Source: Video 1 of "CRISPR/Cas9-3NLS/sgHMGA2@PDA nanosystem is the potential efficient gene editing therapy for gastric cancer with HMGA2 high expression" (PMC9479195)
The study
The authors coat a Cas9 protein/guide RNA complex with polydopamine (PDA), a polymer that assembles itself in weak alkali. The guide RNAs target the gene HMGA2, and the Cas9 carries three nuclear localization signals. They test delivery and gene editing in cultured human gastric cancer cells and in tumour-bearing mice.

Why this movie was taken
It is the continuous recording that goes with the still-image and flow cytometry delivery tests. MKN-45 human gastric cancer cells are kept in medium with the PDA-coated complex. Green is Alexa Fluor 488, chemically attached to the Cas9 protein before coating; the cells themselves carry no stated label. Single panel: grey bright-field image with green fluorescence overlaid. 49 frames over about 24 h, so roughly 30 min apart (worked out from the printed clock, top right; date and time are top left). Scale bar 50 µm.

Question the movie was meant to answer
How does the green signal from the labelled Cas9 behave over a day in culture with the cells, when does it change, and where is it relative to the cells?

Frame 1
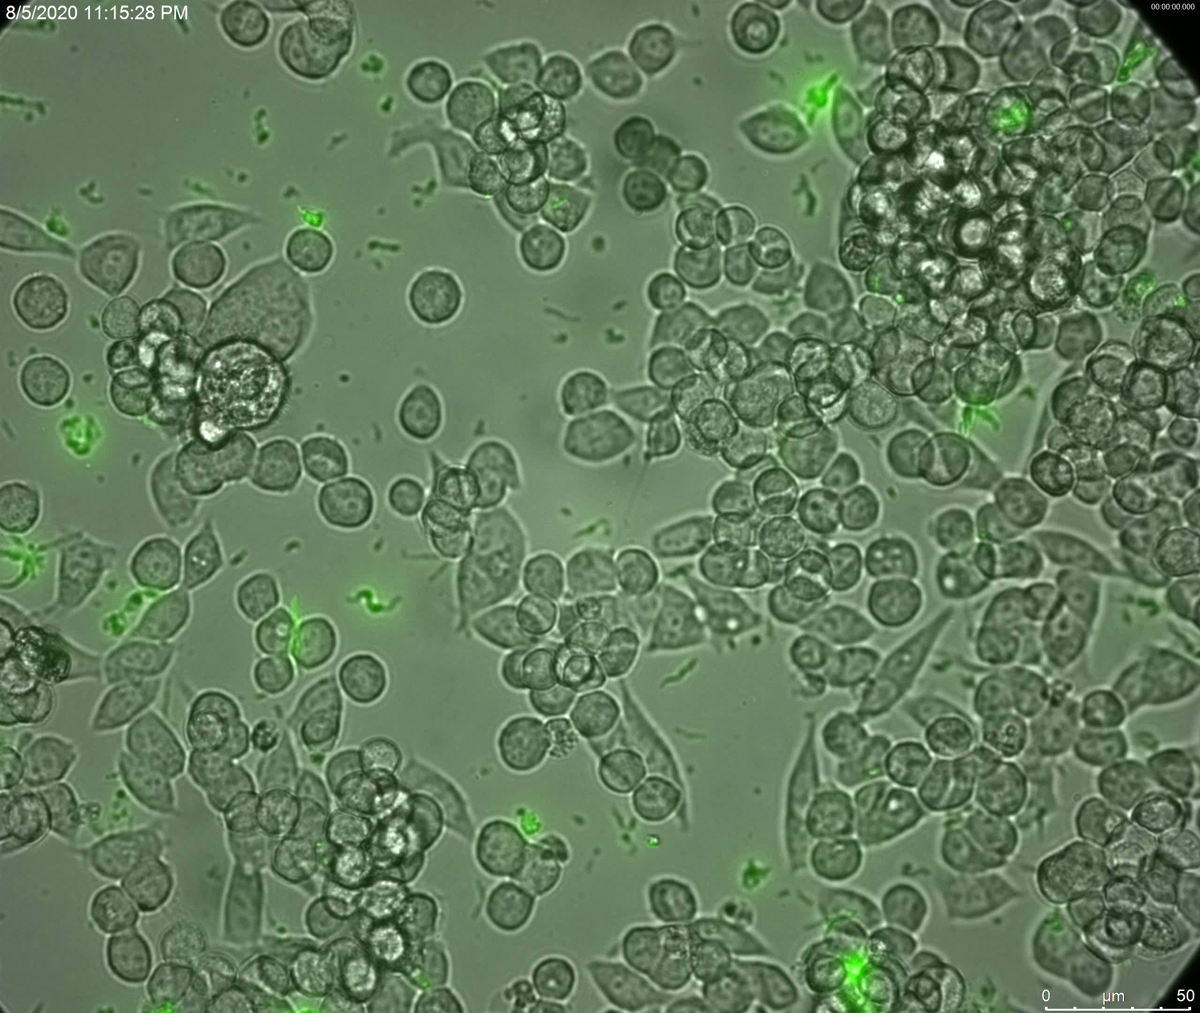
MKN-45 gastric cancer cells are meeting Cas9 that is still mostly outside them. These cells grow partly attached and partly loose, and here spread, spindle-shaped cells lie among round ones, some heaped into multilayered clumps; most have smooth, intact outlines, though a few are granular or blebbed and probably dying.

Cas9 bound to its guide RNA is too large and charged to cross a membrane unaided. The polydopamine coat is meant to protect it and help it stick to cells. In other nanoparticle systems, cells then take up such cargo by endocytosis; Cas9 must escape the endosome, shed its coat and enter the nucleus through its localization signals before it can cut HMGA2. Alexa Fluor 488 reports where the labelled protein is, not whether it is released or editing.

At this point the Cas9 signal sits in ragged clumps several micrometres long, in cell-free spaces or against cell edges, while most cell interiors show no distinct signal. The complex has probably aggregated in the medium, and clumps this size would be hard to engulf whole. Similar dark debris with little signal may be coated material whose dye is quenched by polydopamine. A few cells overlap signal, but this projection cannot separate adhesion from uptake.

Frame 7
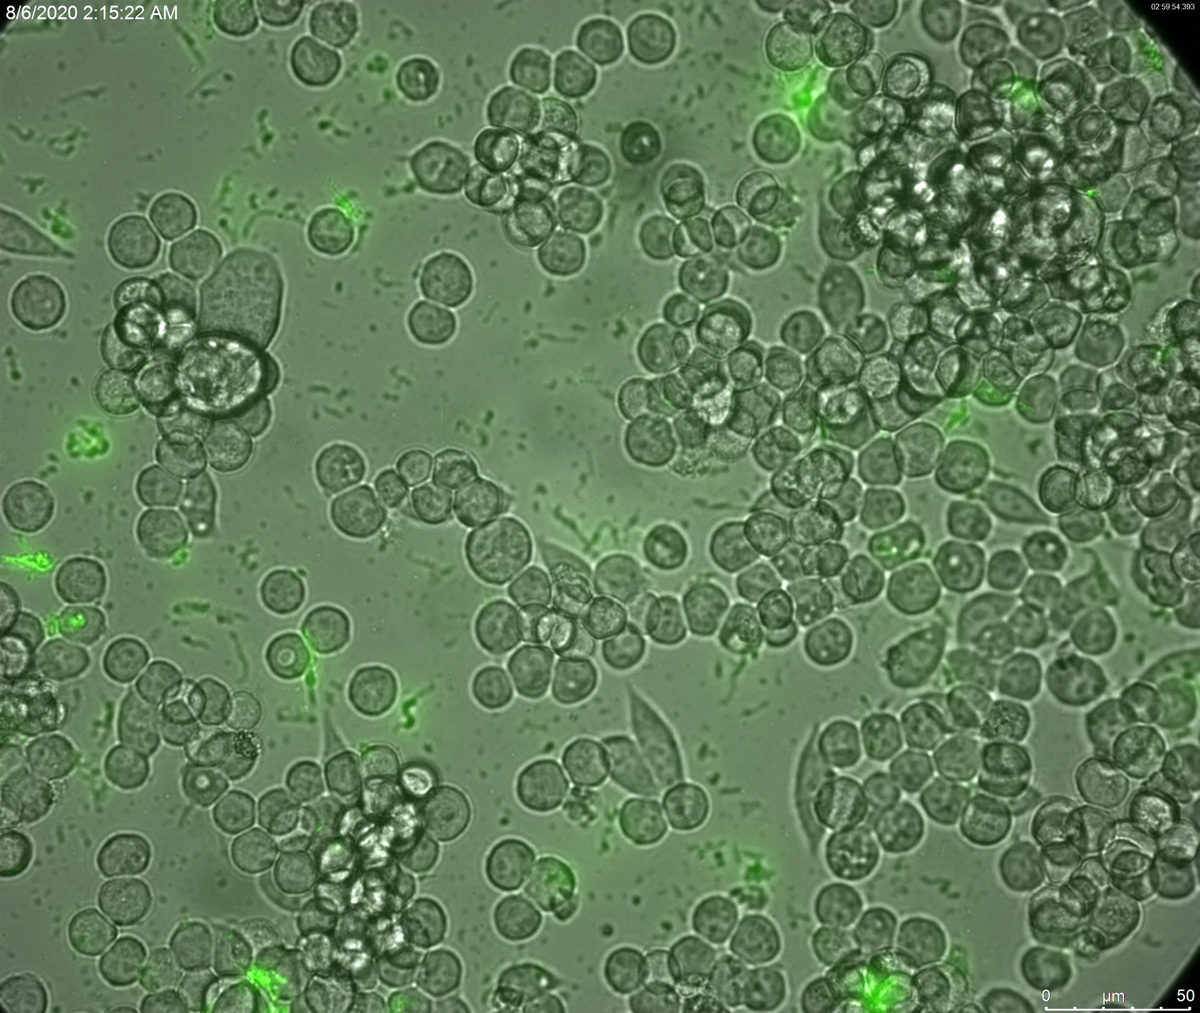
The cancer cells are losing their spread shape while most of the labelled Cas9 stays outside them. Over three hours most spindle cells retract into smooth spheres, many within the first 90 minutes, leaving only a few elongated. So many cells rounding together argues against mitosis, and their intact outlines argue against widespread lysis. They have probably weakened their substrate adhesions and let cortical actomyosin tension round them up. Complex, illumination or a temperature or pH shift on the stage could each be the trigger; no untreated cells are shown.

Small dark particles accumulate in the cell-free spaces, probably complex still aggregating or settling, although a focus shift could exaggerate this and microbial growth is not excluded. Cas9 signal persists in the original clumps, some fainter, including one touching no cell, so dimming alone does not indicate uptake. A few cells now overlap patchy signal, consistent with binding or early endocytosis, but no general intracellular or nuclear signal has appeared.

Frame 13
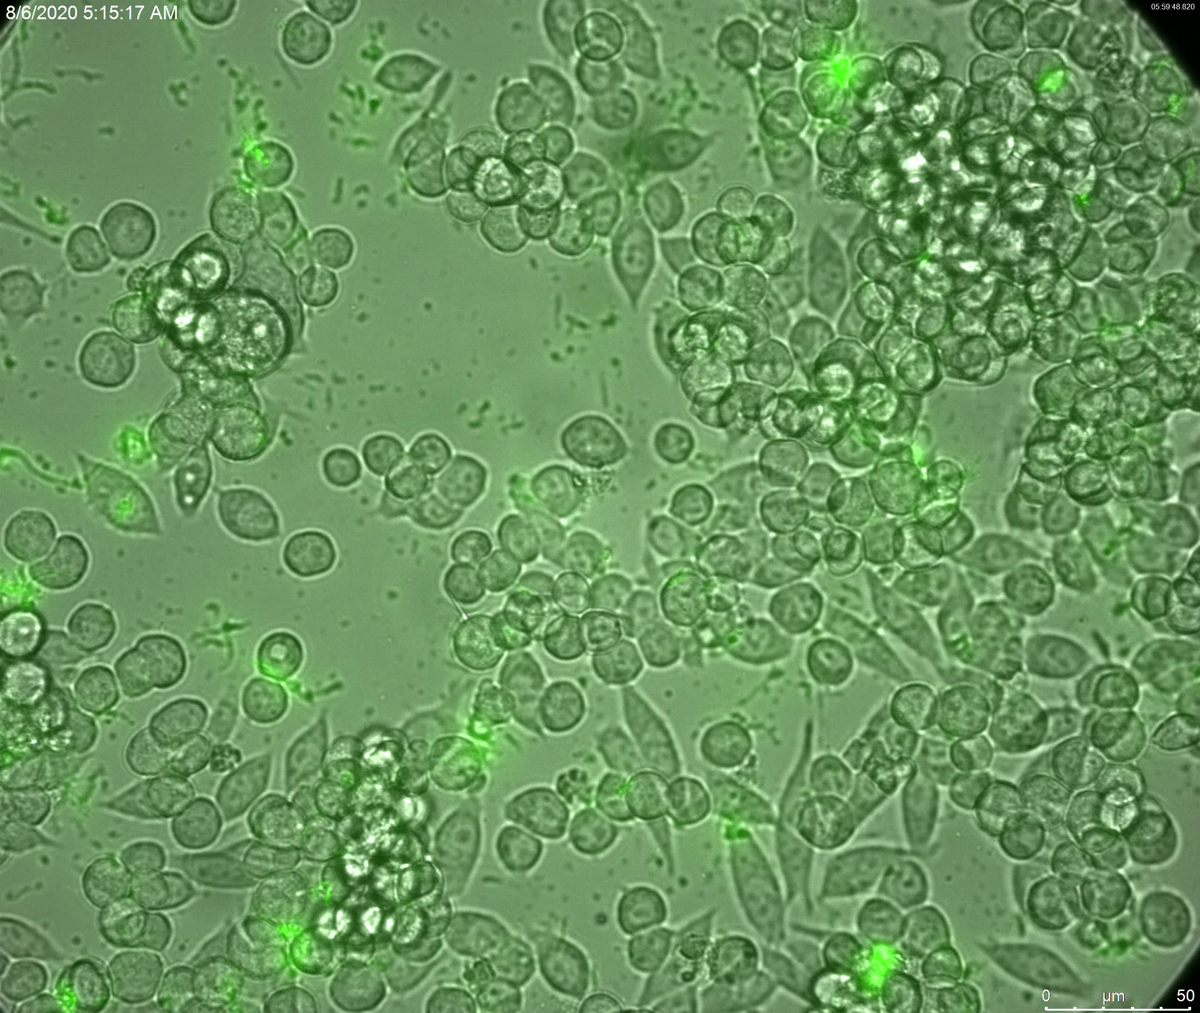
The cancer cells are attaching and spreading again, so their earlier rounding was reversible. Spindle-shaped cells reappear from about the first hour onward, especially among the looser groups, while the multilayered clumps stay mostly rounded. Re-spreading probably involves renewed integrin adhesion and actin-driven protrusion. Because it occurs with complex still present, a temporary handling, temperature or pH stress now seems likelier than sustained toxicity, though adaptation to the complex is possible.

The re-spreading cells are also capturing labelled Cas9. Below the left aggregate, one cell begins rounded with a clump just outside it, spreads against the clump within the first half hour, and holds the signal inside its edge for about the next hour. By two hours the patch lies over the middle of the cell body and stays there. Firm binding followed by rearward actin flow over the cell surface would carry it inward this way, with or without endocytosis. Elsewhere signal follows a rounded cell's rim or gathers where cells meet, which fits surface binding.

Signal over cells now begins to exceed that over the medium. The medium brightens too, and the abrupt step at the end is mostly a video-compression refresh, so neither shows cytosolic delivery. No nuclear accumulation is evident.

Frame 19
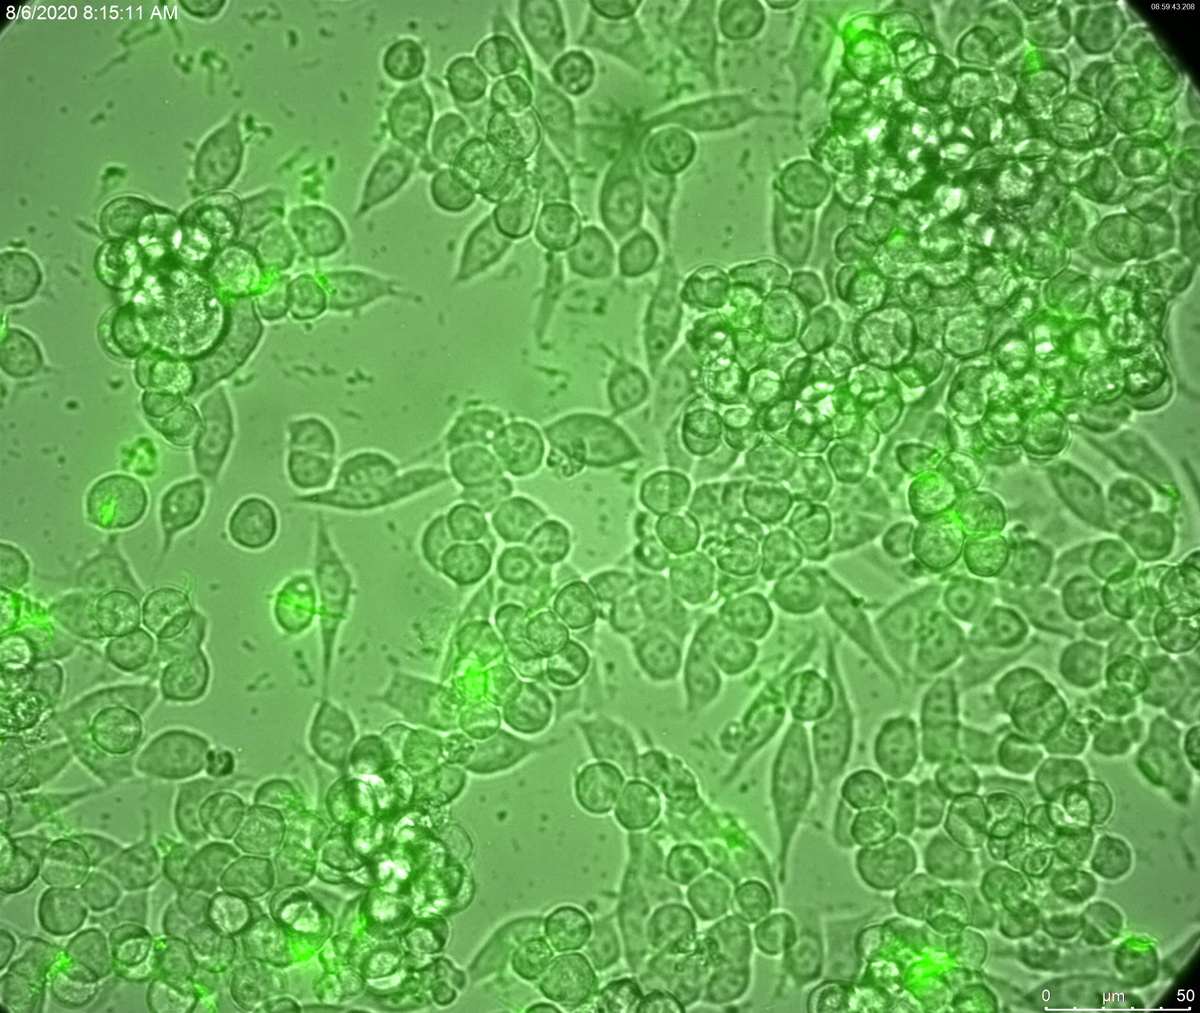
The cancer cells are pulling together, and labelled Cas9 is increasingly caught at their contacts. The large mound and its neighbouring groups close the gap between them within about the first 90 minutes and then form a more continuous mass, probably through crawling, cell-cell adhesion and cortical tension. Looser cells keep extending spindle shapes, which further supports recovery from the early rounding.

Near the mound, a few rounded cells gather around one Cas9 deposit, ending with strong signal where they meet and fainter signal along their outlines. This fits sticky complex bridging or coating membranes better than release into cytosol. The cell that captured a clump earlier has rounded up but still holds the patch after three hours, which strengthens the case for firm binding or endocytosis, while another clump just beside it remains outside.

Signal over cells grows to nearly twice its earlier lead over the surrounding medium, so more Cas9 is probably becoming cell-associated. The medium itself brightens through the interval as well, with its sudden late jump largely a compression step, so total brightness overstates delivery. No distinct nuclear signal has appeared.

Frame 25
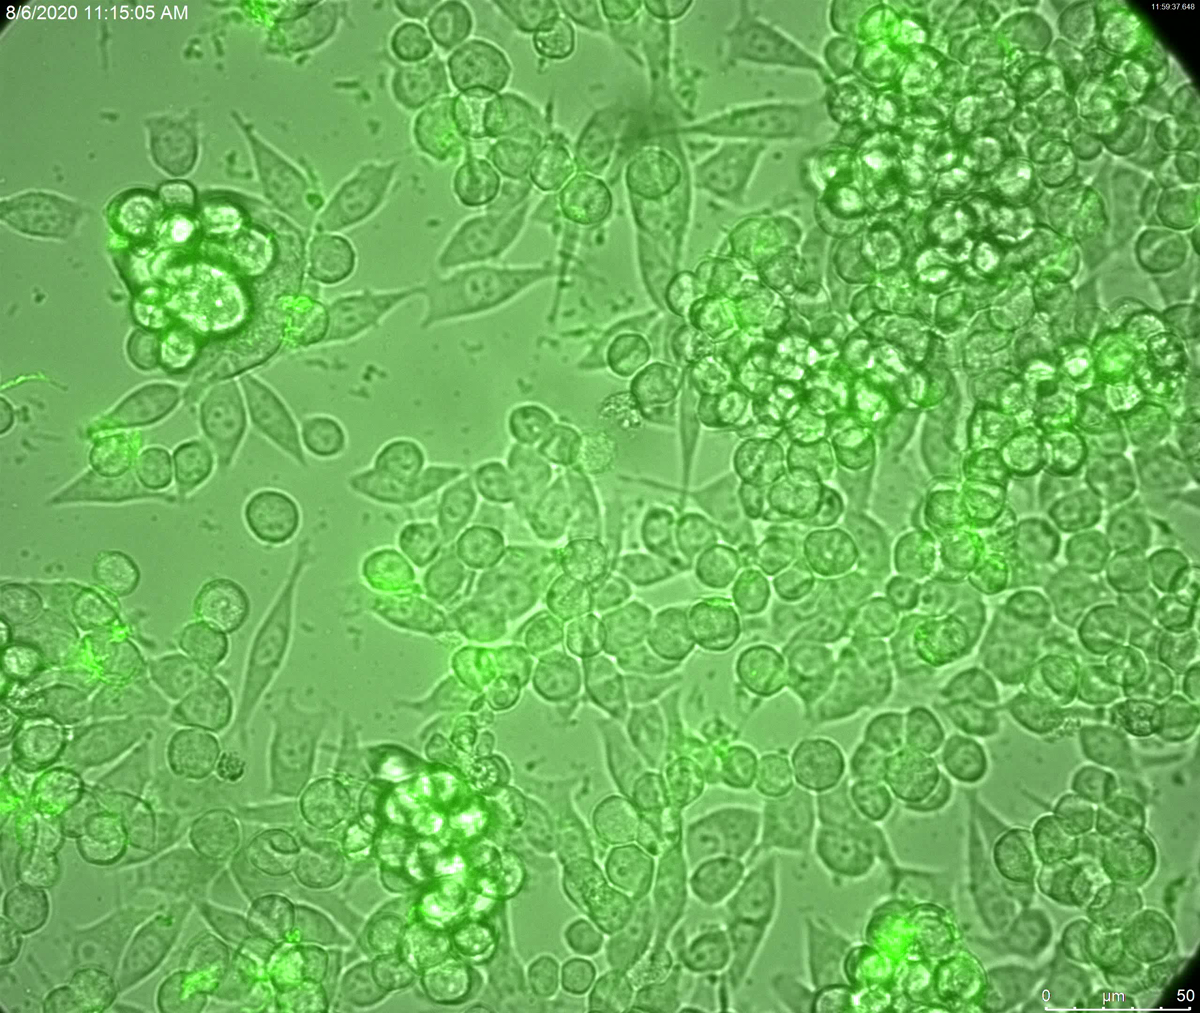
The cancer cells are sorting into tight, raised aggregates and a motile, spread population that carries Cas9 with it. Two outlying clumps round up and stand taller, probably because cell-cell adhesion and cortical tension outweigh their grip on the substrate. The large mound's fusion is only partial: its lower lobes draw apart again over the last hour or so, exposing flatter cells between them. Spindle cells remain plentiful, so sustained toxicity still looks unlikely, although a few granular, blebbed cells are probably dying.

One isolated cell carries its Cas9 signal for the whole interval while migrating roughly 35 µm to join neighbours, ending with signal across its body and at its edge. That supports firm attachment or endocytosis, but not endosomal escape. Below the mound, the deposit shared by rounded cells becomes patchier and dimmer as they rearrange, probably through dispersal across membranes, partial uptake or defocus. Spread cells with visible nuclei show no distinct nuclear Cas9.

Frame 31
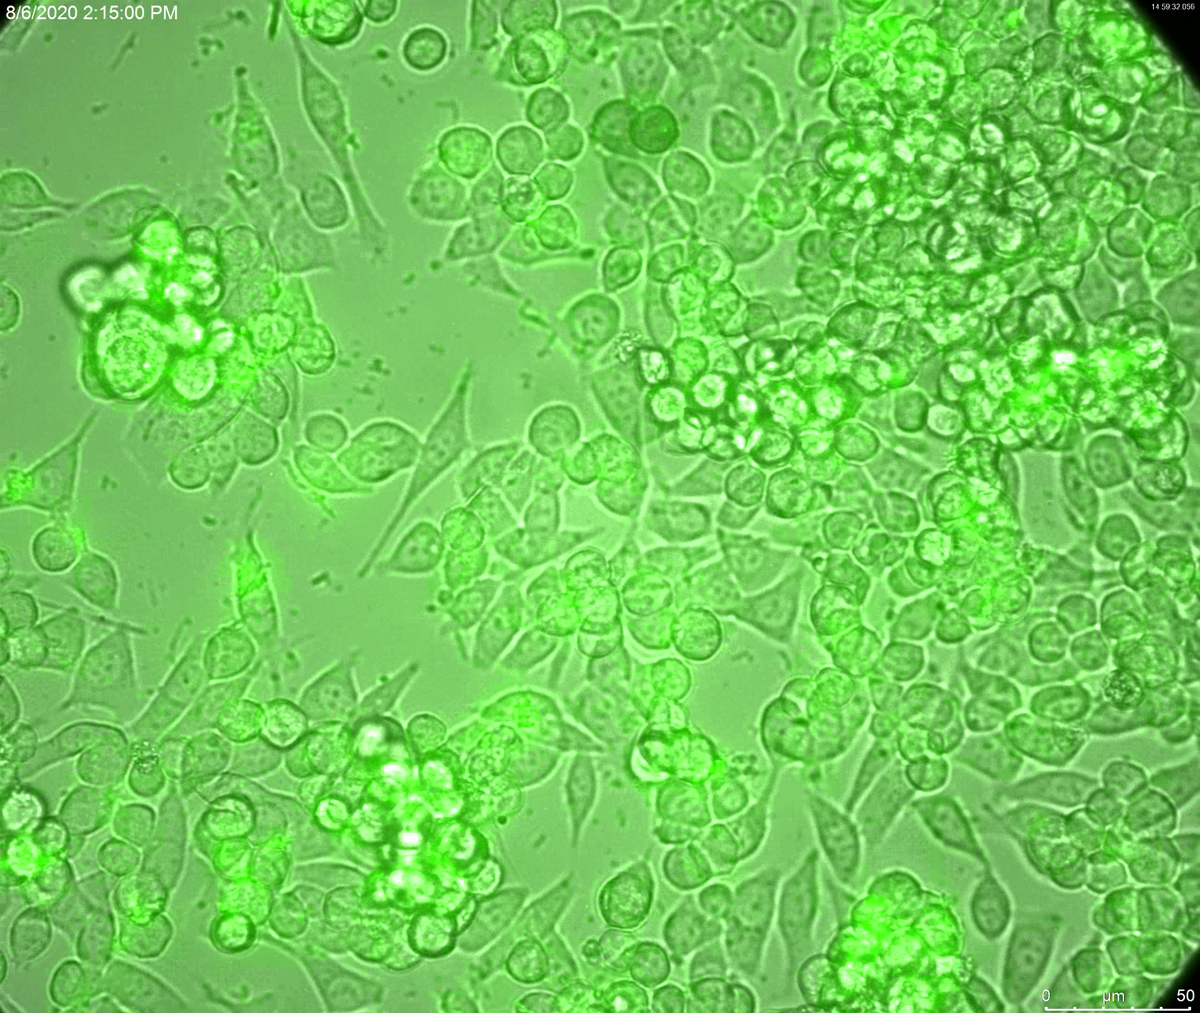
The cancer cells now carry much of the visible Cas9 around the culture. From the crowded group near the left edge, a cell pulls out with a ragged Cas9 patch and travels nearly 60 µm in three hours. It first fans out with spiky protrusions, then narrows into a spindle with signal concentrated toward its projecting end. Because the patch moves and deforms with it, firm binding or endocytic retention is likely. The ragged shape suggests that part still sits on the membrane, and the movie cannot show escape from endosomes.

More cells have patchy signal, particularly in the central and right-hand groups, probably from further uptake or transfer of sticky complex at contacts. The raised aggregates look brightest, but their stacked, light-bending cells already saturate the display, so their load cannot be compared with that of thin cells, and cell-free medium has brightened too. Spread cells still show recognisable nuclei without distinct Cas9 enrichment, so nuclear delivery remains undemonstrated. Continued migration and spreading argue against widespread acute toxicity.

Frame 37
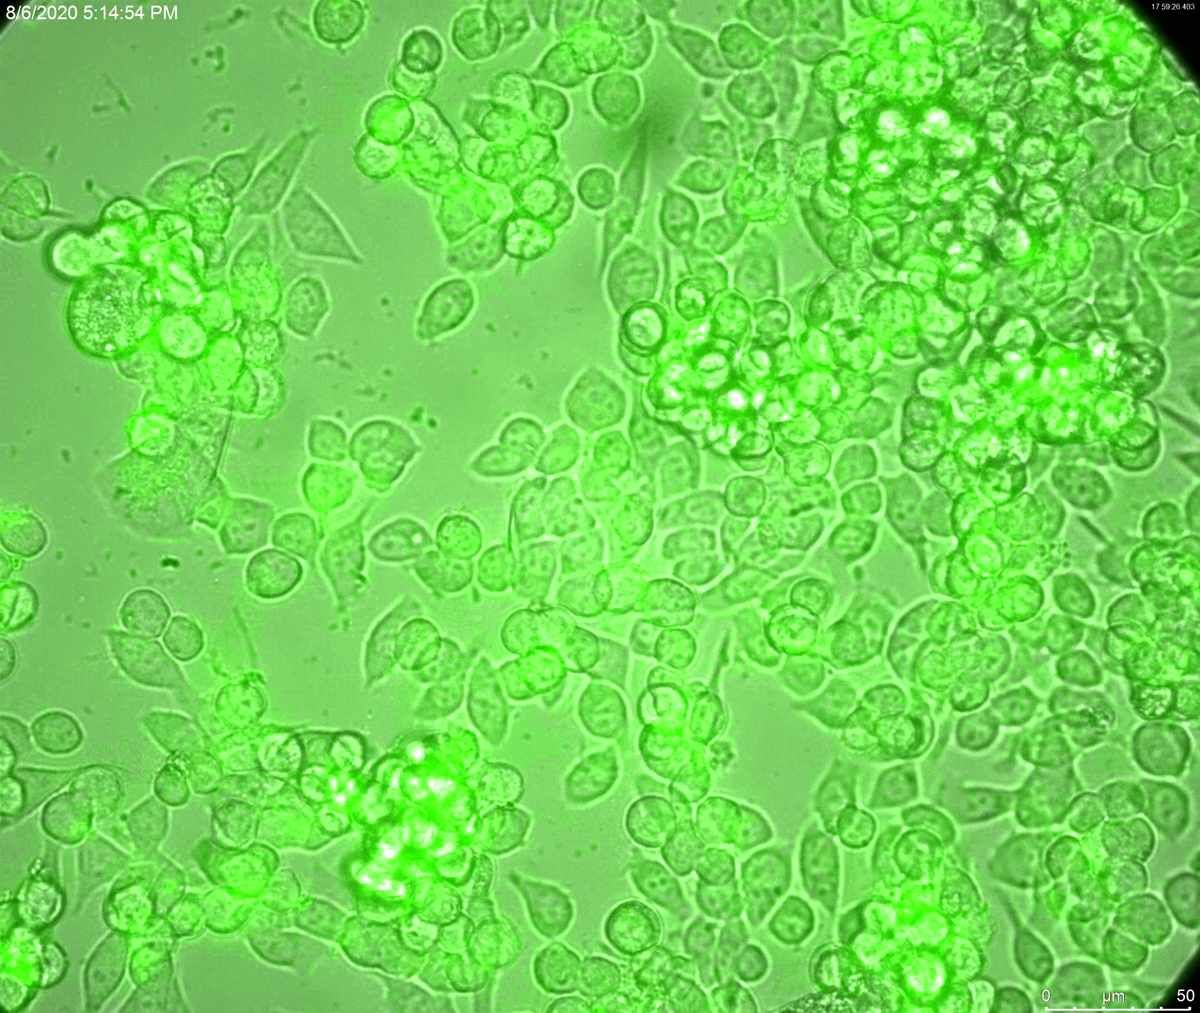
The cancer cells are consolidating, and Cas9-bearing cells bring their cargo into groups. A signal-rich cluster at the top edge crawls roughly 40 µm inward and merges with a loose neighbouring group by about two hours, ending as a compact aggregate with signal over cell bodies and at contacts. New cell-cell adhesions probably hold it together.

The spindle cell that carried Cas9 outward loses its extended form between 30 and 60 minutes, when a bright, rounded cell appears in the group behind it. It probably retracted its protrusion by actomyosin contraction and took the cargo with it, although the half-hour gap leaves its identity uncertain. Signal-bearing cells there later extend spiky processes again, so rounding need not mean death.

Beneath the left aggregate, a broad, flat, granular cell keeps spreading outward with faint, speckled signal, consistent with endosomal or surface-bound Cas9. It is probably the granular sheet that has lain along this aggregate's edge since the start. From about two hours a rounded, signal-rich cell at the aggregate's base moves out over its margin. Several neighbouring spread cells remain dim, so loading is uneven, and visible nuclei show no distinct enrichment.

